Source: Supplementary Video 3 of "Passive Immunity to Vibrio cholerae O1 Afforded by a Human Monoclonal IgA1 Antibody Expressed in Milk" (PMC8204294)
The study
The authors made transgenic mice that secrete ZAC-3, a human dimeric IgA1 against the core/lipid A region of V. cholerae O1 lipopolysaccharide, into their milk. They test what this milk does to the bacteria in newborn mice and in culture, including their swimming.

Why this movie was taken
It is the control in a liquid motility assay. Mid-log phase V. cholerae O395 (classical Ogawa) carrying an mCherry plasmid, in LB, were mixed with a 1:100 dilution of stomach homogenate from a 4- to 5-day-old pup nursed by a wild-type CD-1 dam, so without ZAC-3. The mCherry marks the bacteria, shown as bright on a dark grey background. Single panel; two clips joined, labelled 0 min and 5 min after treatment. Each clip covers 10 s in 10 frames (about 1 s per frame), so there is a jump in time between the clips. Scale is not given.

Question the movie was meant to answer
How do the bacteria behave in control stomach homogenate, and does this differ between 0 and 5 minutes after mixing?

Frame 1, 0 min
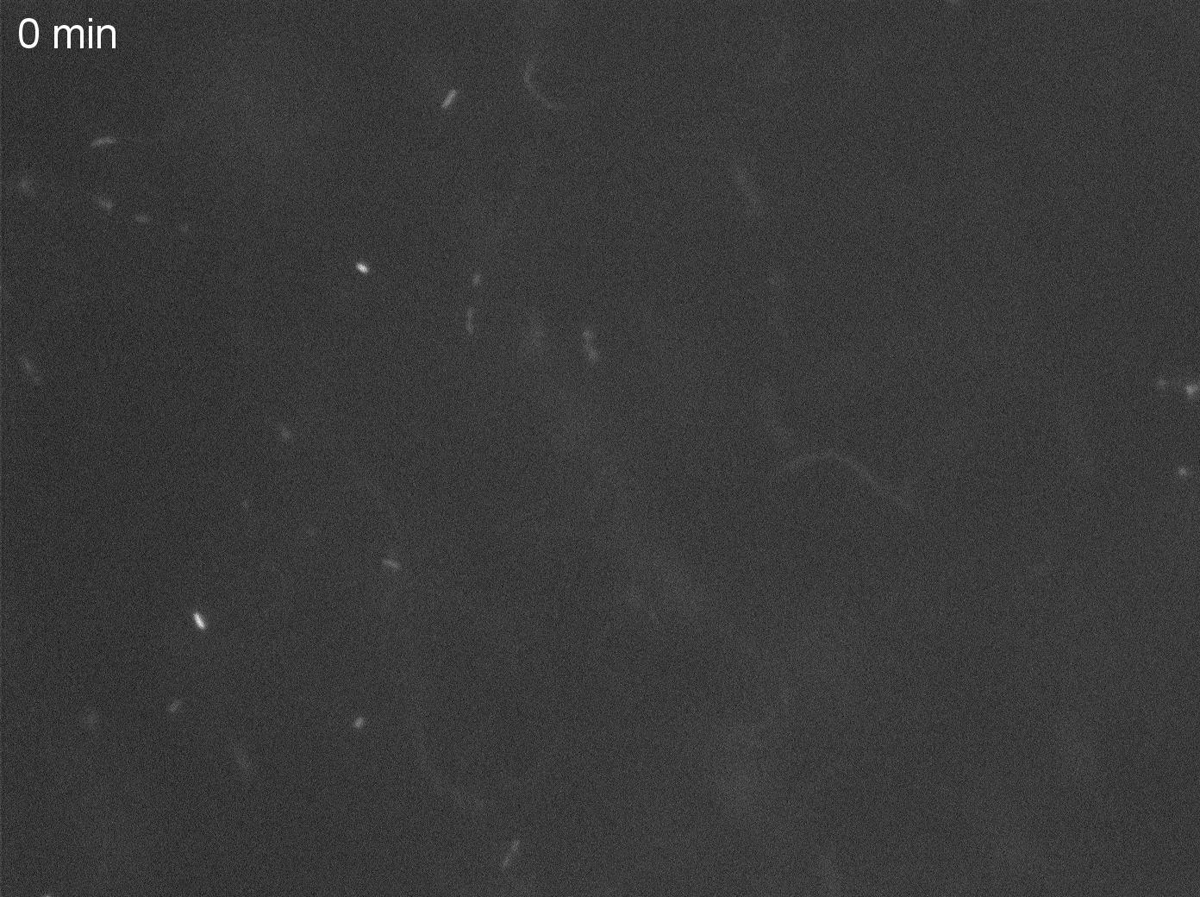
Vibrio cholerae is a curved rod driven by a single polar flagellum, whose motor runs on sodium ions flowing into the cell. The flagellum is sheathed in an extension of the outer membrane that, from other work, carries LPS, so an antibody against LPS could in principle bind both body and flagellum, cross-link neighbouring cells and stall swimming. This control supplies the digested milk, fats and host proteins of a pup's stomach without ZAC-3, and so asks whether that mixture alone slows or clumps the bacteria.

Just after mixing, the bacteria are dispersed and many are probably swimming. mCherry marks a few cells as sharp, compact rods, which were nearly still during the exposure, whereas others spread their signal into faint arcs many cell lengths long. Such an arc is best read as the path of one cell swimming through the exposure, and its smooth bend fits a run curving near a surface. A filamentous cell could look similar, but should persist in the next frame. Some faint, blurred cells probably lie out of focus, as expected in a liquid layer. The few close pairs may be dividing mid-log cells or chance neighbours; no large aggregates are visible.

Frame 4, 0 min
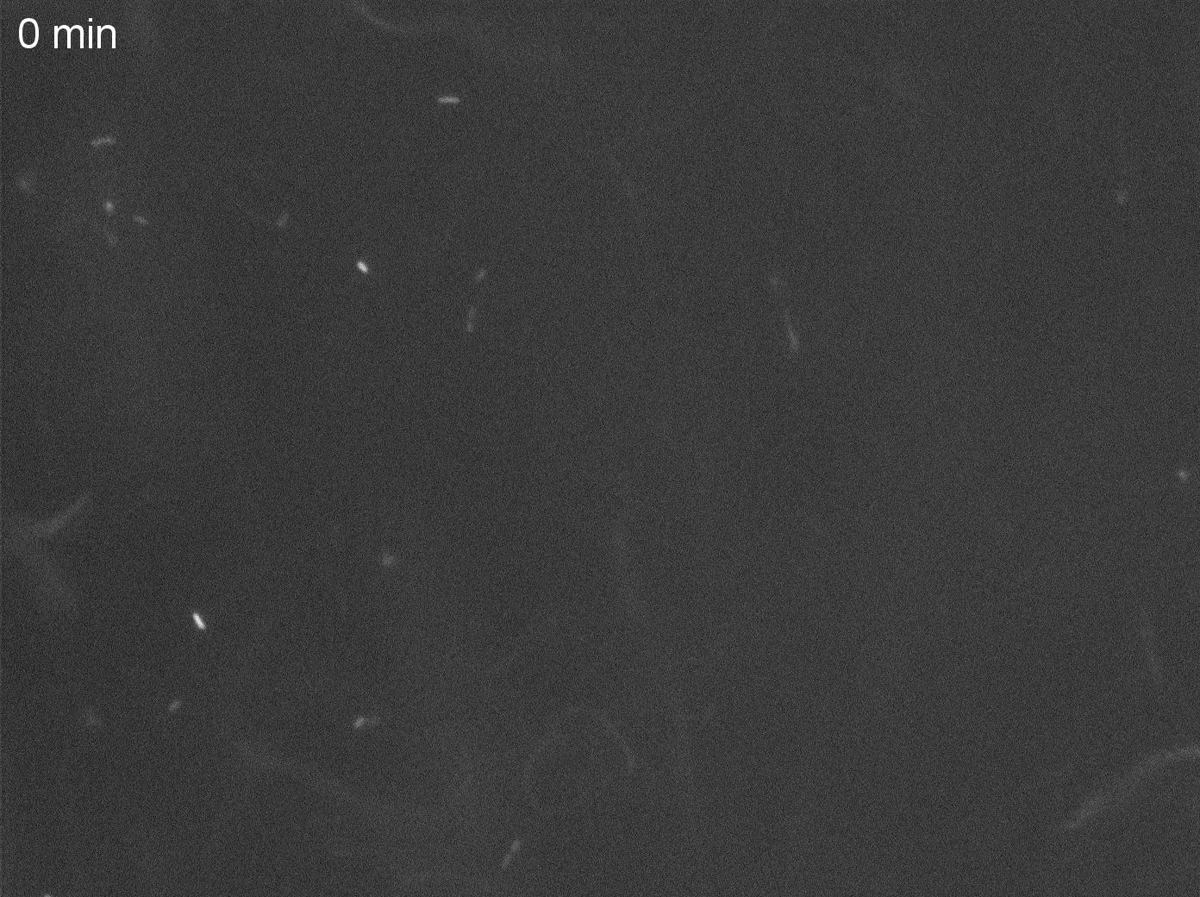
The free-swimming bacteria keep crossing the field, so the control homogenate has not stopped their flagellar motors in these first seconds. The mCherry arcs are replaced by new ones in every frame, which confirms that they are swimming paths rather than filamentous cells. One cell swept through a U-shaped turn about fifteen body lengths long within a single exposure, and others now trace fresh curves, probably because the rotating body and flagellum feel drag from a nearby surface.

A second group holds its place, and the brightest rods barely shift. Another rod swings from oblique to horizontal about a fixed centre, and two elongated cells shorten to spots as if tipping toward end-on. These cells are probably held to the glass by the body, flagellum or pili, with some freedom to pivot; a non-motile or dead cell stuck there could look similar. What looked like a close pair near the centre becomes one short rod a second later, slightly farther along, then a streak, then nothing. It was probably one cell moving off rather than a lasting clump, and no aggregate is forming.

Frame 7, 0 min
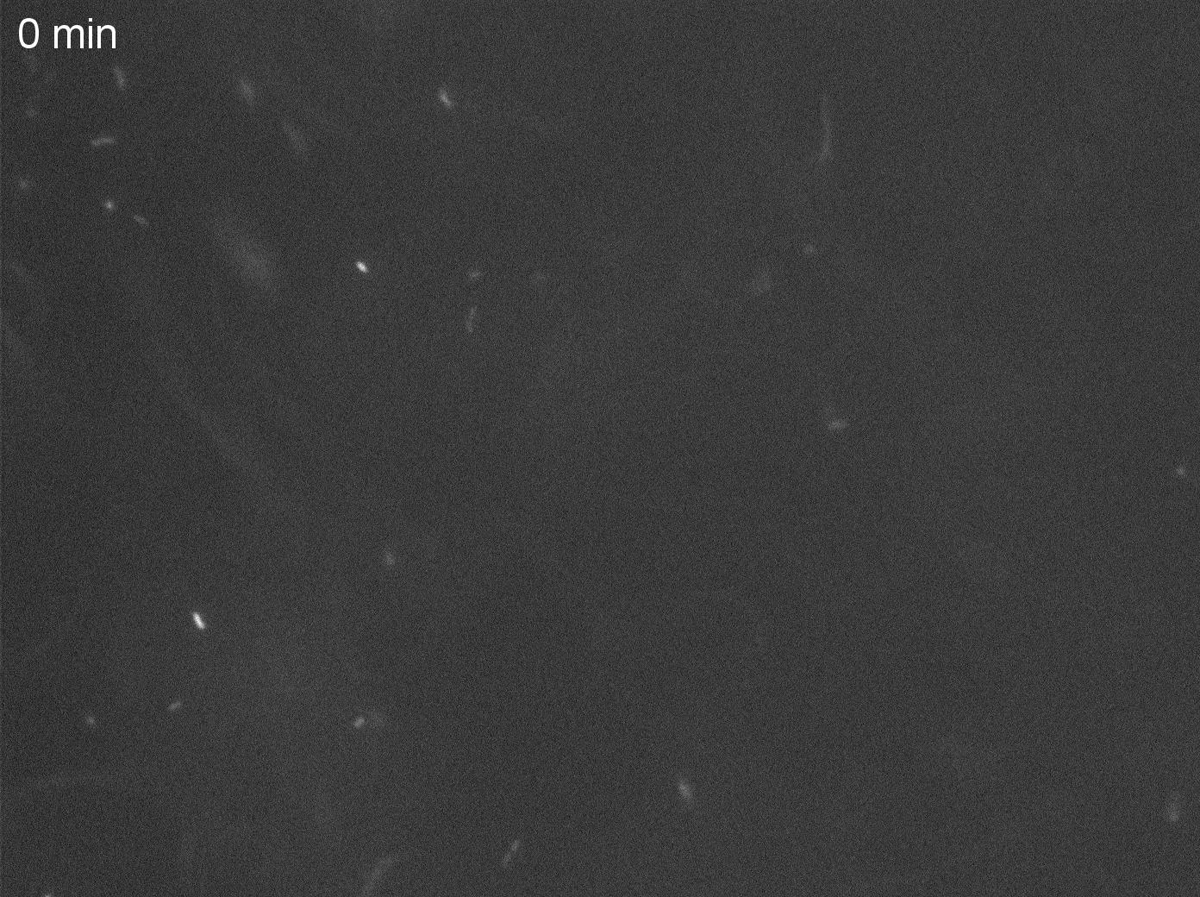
The bacteria now separate into three states: swimming, held at the surface, and carried passively. Swimming continues, with new faint mCherry arcs in each exposure. One traces what looks like a nearly closed ring, a full turn in about a second or less, supporting circling near the glass.

Several short, blurred cells far apart in the field move in nearly the same direction at about one or two body lengths per second, much slower than the swimmers. Such shared motion suggests that slow liquid flow is carrying cells that are not swimming. A larger, diffuse smear moves faster along a similar course, perhaps an out-of-focus cell or small clump higher in the flow.

At the surface, one rod became sharp, stayed for at least a second, then disappeared, so it probably touched down and detached. Another swung through its angle about a fixed centre, pivoting on a tether by its own motor or thermal motion. No growing aggregate is visible.

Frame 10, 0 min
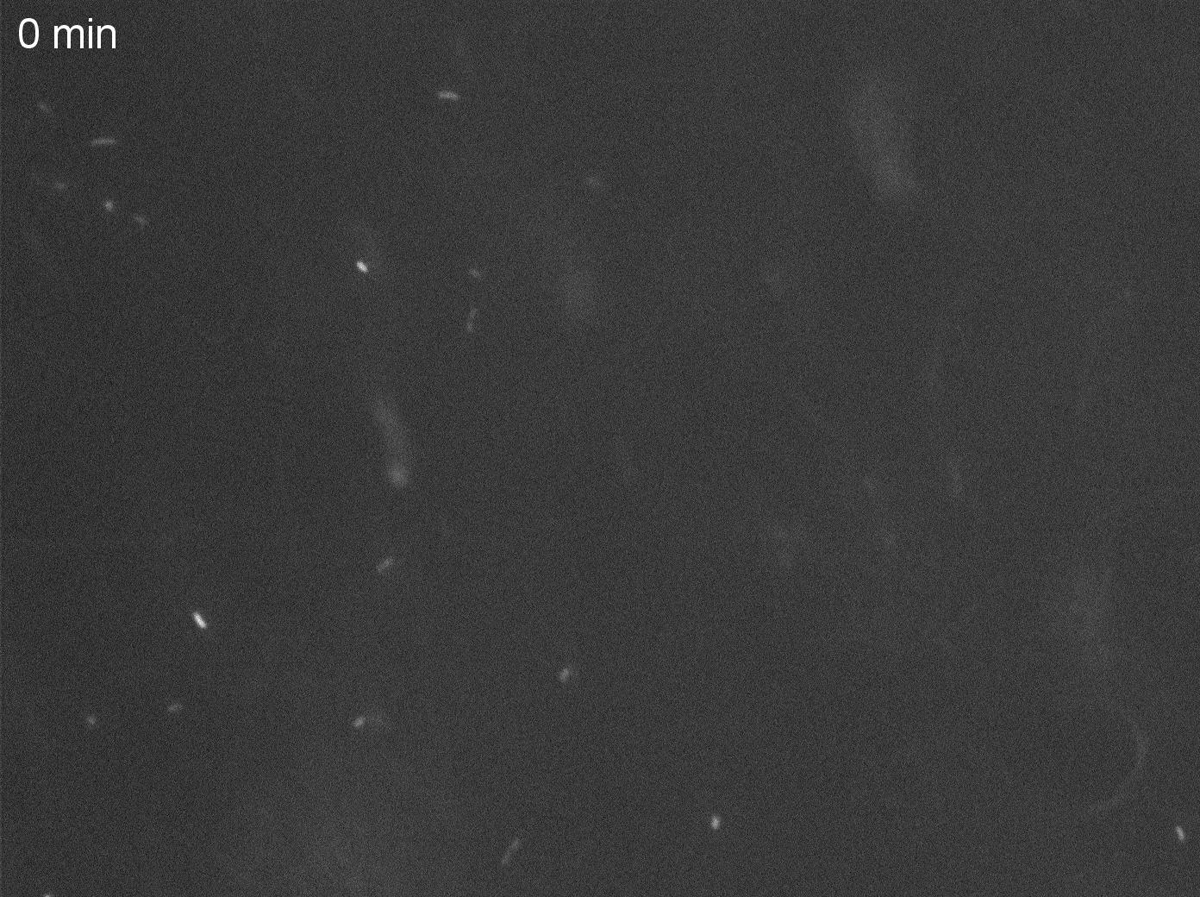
The bacteria are exchanging between the liquid and the glass, and the surface contacts differ in how long they last. Two slowly carried cells sharpened and came nearly to rest as they reached the focal plane, one foreshortened to a spot as if attaching end-on, so they have probably just adhered. Another rod held still for about a second and was then gone, so its contact was brief. Cells already held still pivot: one swung through a wide angle about a fixed centre, and another changed from a spot to a rod, probably tipping over toward the glass.

The diffuse smear kept moving at about four body lengths per second, then bent and narrowed as it neared focus. Its stretches in successive exposures join end to end into one curved path, so it travels as a single unit and may be a swimmer. It carries about twice the mCherry of the brightest held rod, however, so a dividing pair or a small group remains as possible as one unusually bright cell. A fresh, broad mCherry arc shows that swimming continues. As the 0 min clip ends, the control homogenate has neither visibly stopped motility nor gathered cells into large aggregates.

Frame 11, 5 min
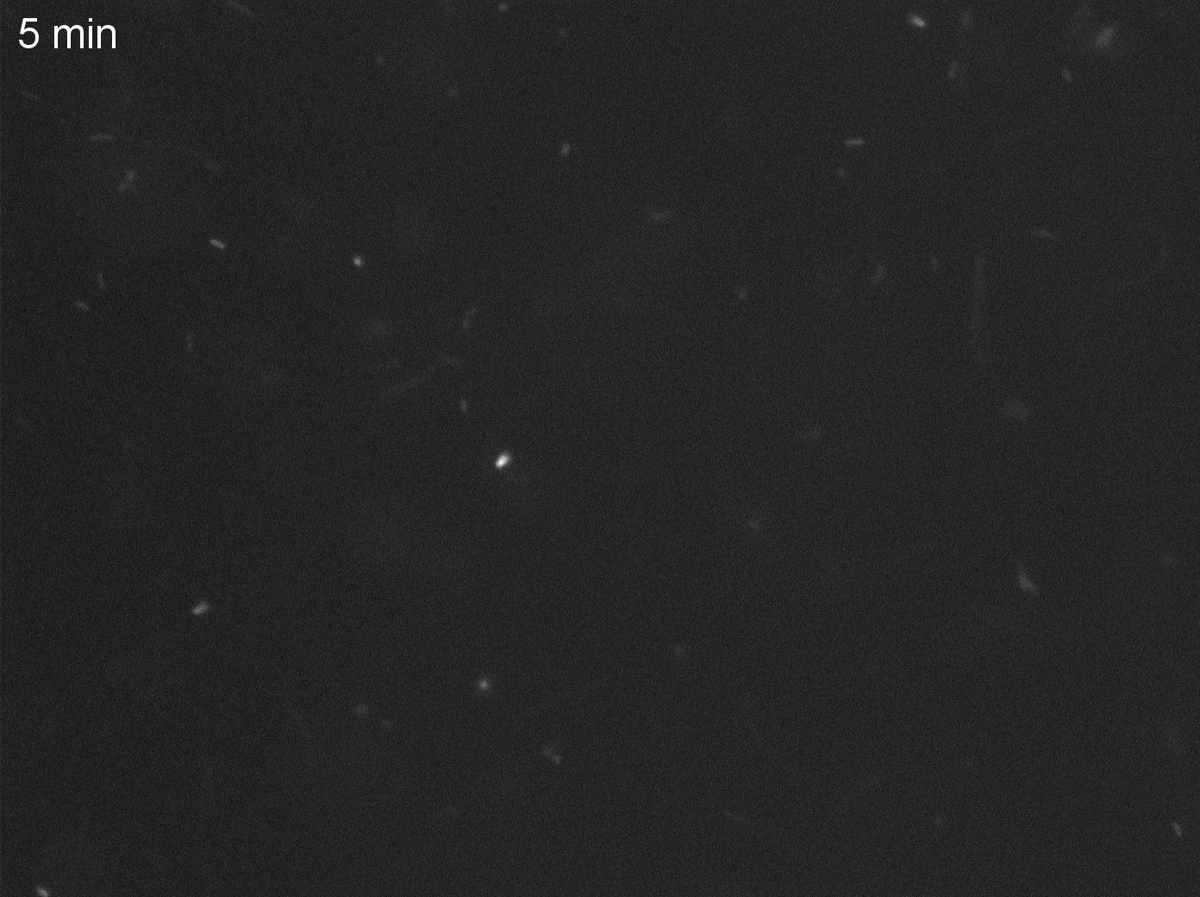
Five minutes in control homogenate have not stopped the bacteria swimming: mCherry still traces long, faint paths, including a wide hook resembling surface circling and a nearly straight run. The sodium-driven motors therefore still work in at least some cells. The whole image is darker, so fainter paths do not by themselves mean weaker swimming, and one frame cannot show whether speed changed.

The field appears to be the same one, because several rods occupy almost the same places as before the gap. Those cells have probably stayed attached for five minutes, although replacement at the same spots cannot be excluded. One has a different angle and another now looks like a spot, consistent with continued pivoting. Other bright cells have gone and new ones have appeared, so surface contact remains partly reversible.

More short rods are now in focus, probably through settling or adhesion. They remain mostly single and scattered, with no large aggregates, so the control milk mixture has not visibly cross-linked them.

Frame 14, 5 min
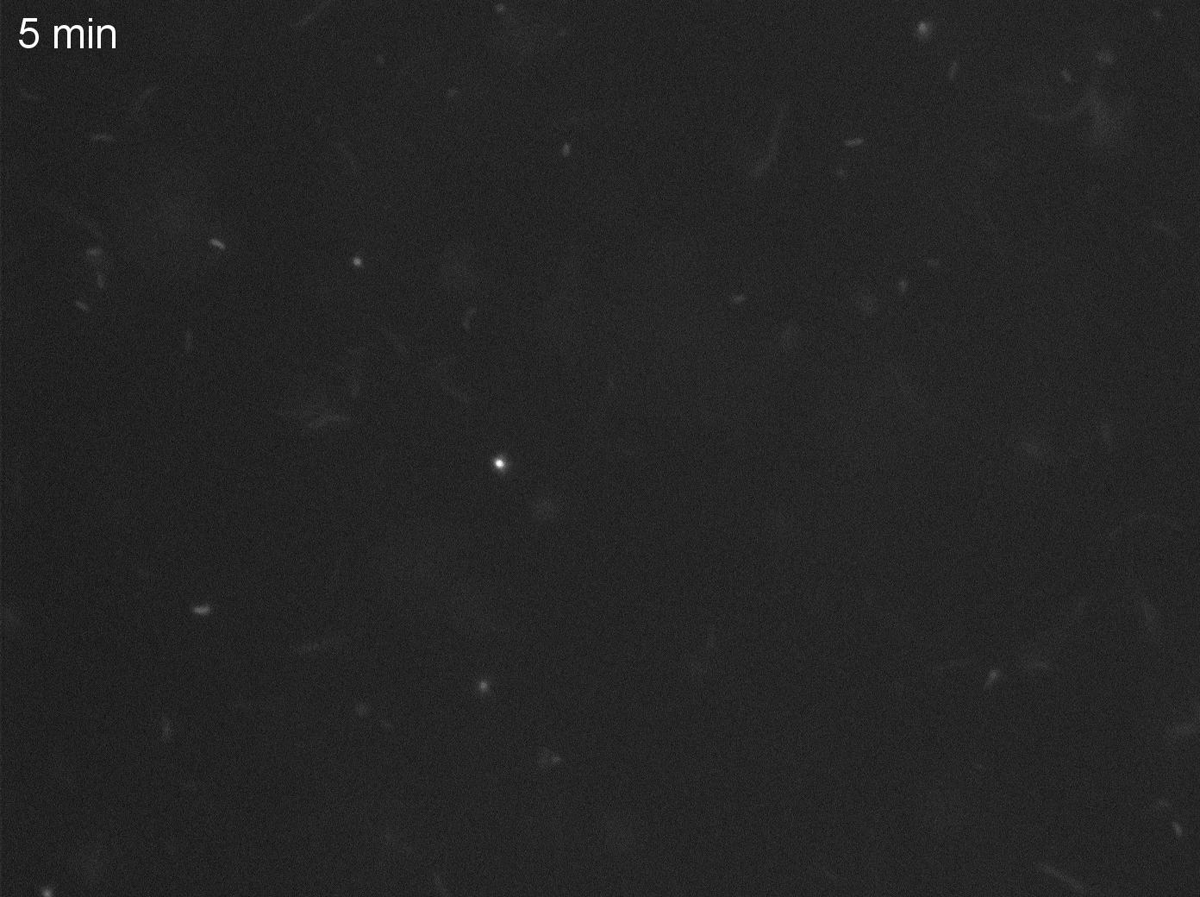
Swimming is still sustained after five minutes in control homogenate: over about three seconds, each exposure shows new curved mCherry paths several cell lengths long. Many cells' sodium-driven motors are therefore still turning. One cell toward the right side leaves three successive traces that join end to end into a single bend, so each exposure lasts nearly the whole second between frames and a path's length roughly gives the distance swum in a second. That cell manages only about two body lengths per second.

The attached cells differ in how they are held. Several rods keep both place and angle, suggesting contact along the body. The brightest rod instead turned, then shortened to a spot and stayed that way, probably tipping end-on about a polar attachment. Another swung through horizontal and part-way back, which fits a loose tether moved by thermal jostling or a weak motor. One faint rod near the brightest cell faded and was gone within two seconds, probably by detaching or leaving focus.

A blurred cell came beside a held rod and was no longer there a second later, so this close encounter did not become lasting adhesion. A new cell now sits beside another held rod, but one frame cannot show whether it will stay.

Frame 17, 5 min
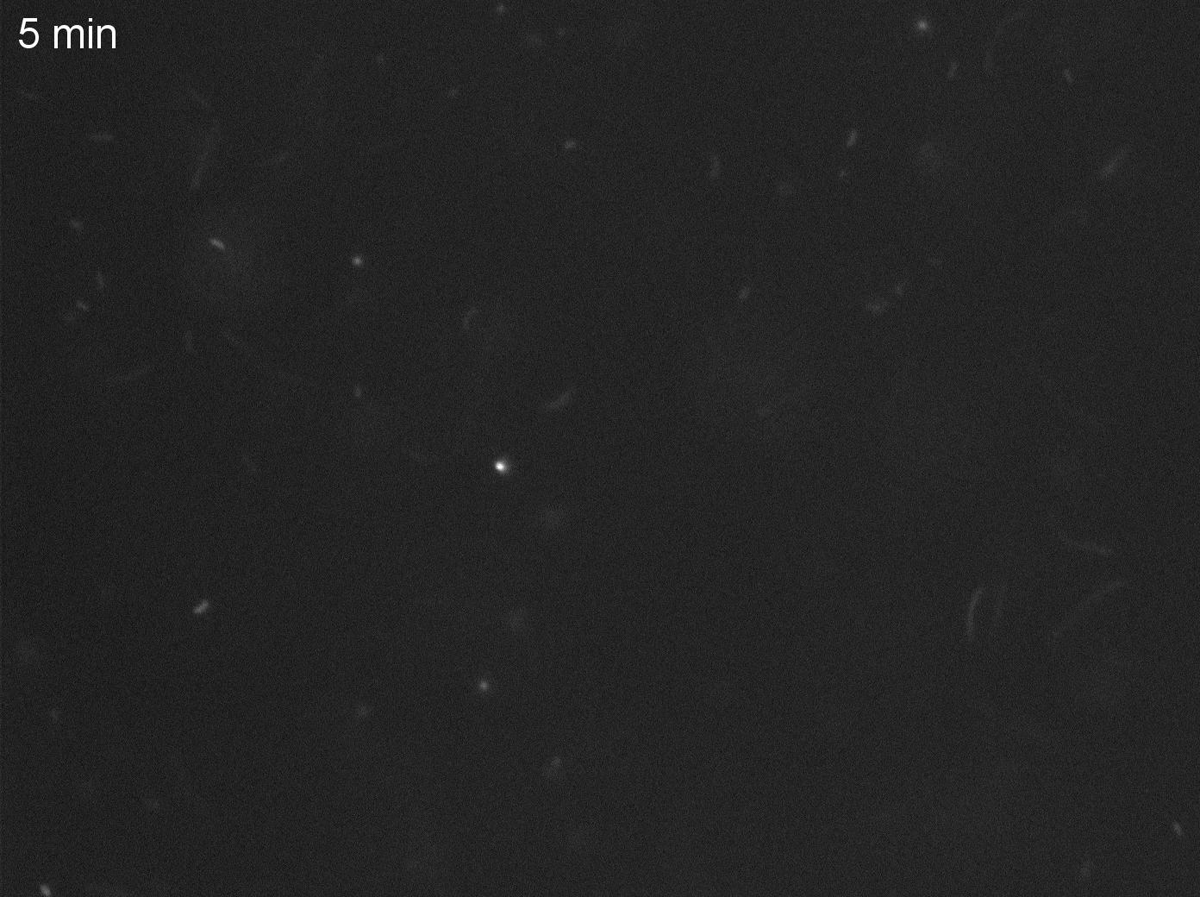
The bacteria keep swimming while individual cells join and leave the glass, so surface contact is still a two-way exchange in control homogenate. Below the long-held end-on cell in the upper left, a faint cell stopped and has now held its place for about two seconds, probably newly attached. The cell that had come beside a held rod left within a second. A bright rod near the right side slid less than a body length over about a second and then left, so neither contact lasted.

Other held cells still pivot. Two rods stayed near horizontal, then swung to an oblique or steep angle, while their neighbours kept both place and angle, so the looseness belongs to individual tethers.

Fresh mCherry paths include a tight hook and paired parallel curves, which one cell looping near the glass could produce. One short arc, however, recurred in almost the same place in consecutive exposures; it may be a cell circling back or a held filament, so not every arc is certainly a swimming path.

No aggregate is visible in focus. A large, out-of-focus glow drifting past a held rod in the upper left carries as much mCherry as several typical held cells, so it could be a small clump or one unusually bright cell above the focal plane.

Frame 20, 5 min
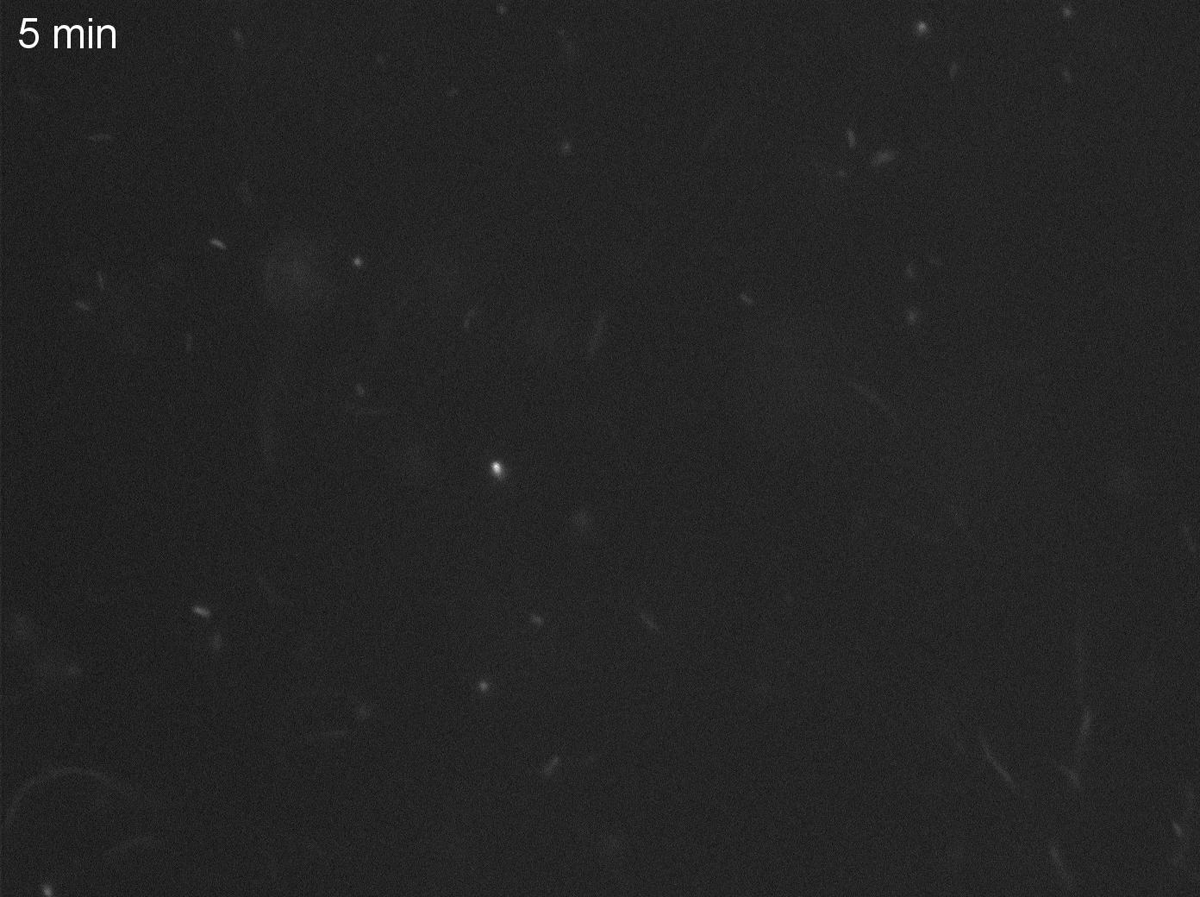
Swimming continues to the end of the 5 min clip, at very different speeds in different cells. Near the lower left edge, one bacterium sweeps a broad semicircle about eight body lengths long in a single exposure of roughly a second. Just above the brightest cell, another advances only one or two body lengths per second. Its short, curved mCherry traces nearly join end to end, so it is probably a slow swimmer. A hook-shaped cell nearby keeps its place and form throughout, so some short arcs are held, curved cells rather than paths.

Several blurred cells drift slowly together, and one sharpens as it nearly stops, probably settling onto the glass. The large glow in the upper left also drifts slowly and shrinks as it nears focus, still with more mCherry than any single held cell, so a small clump there cannot be excluded. Another cell moves against this drift, probably under its own power. Held rods still pivot, and the brightest cell begins to tip out of its end-on position.

No clump forms among the in-focus cells. By eye, control homogenate has neither arrested the bacteria nor gathered most of them into aggregates by 5 min, although any modest change in speed remains unresolved.

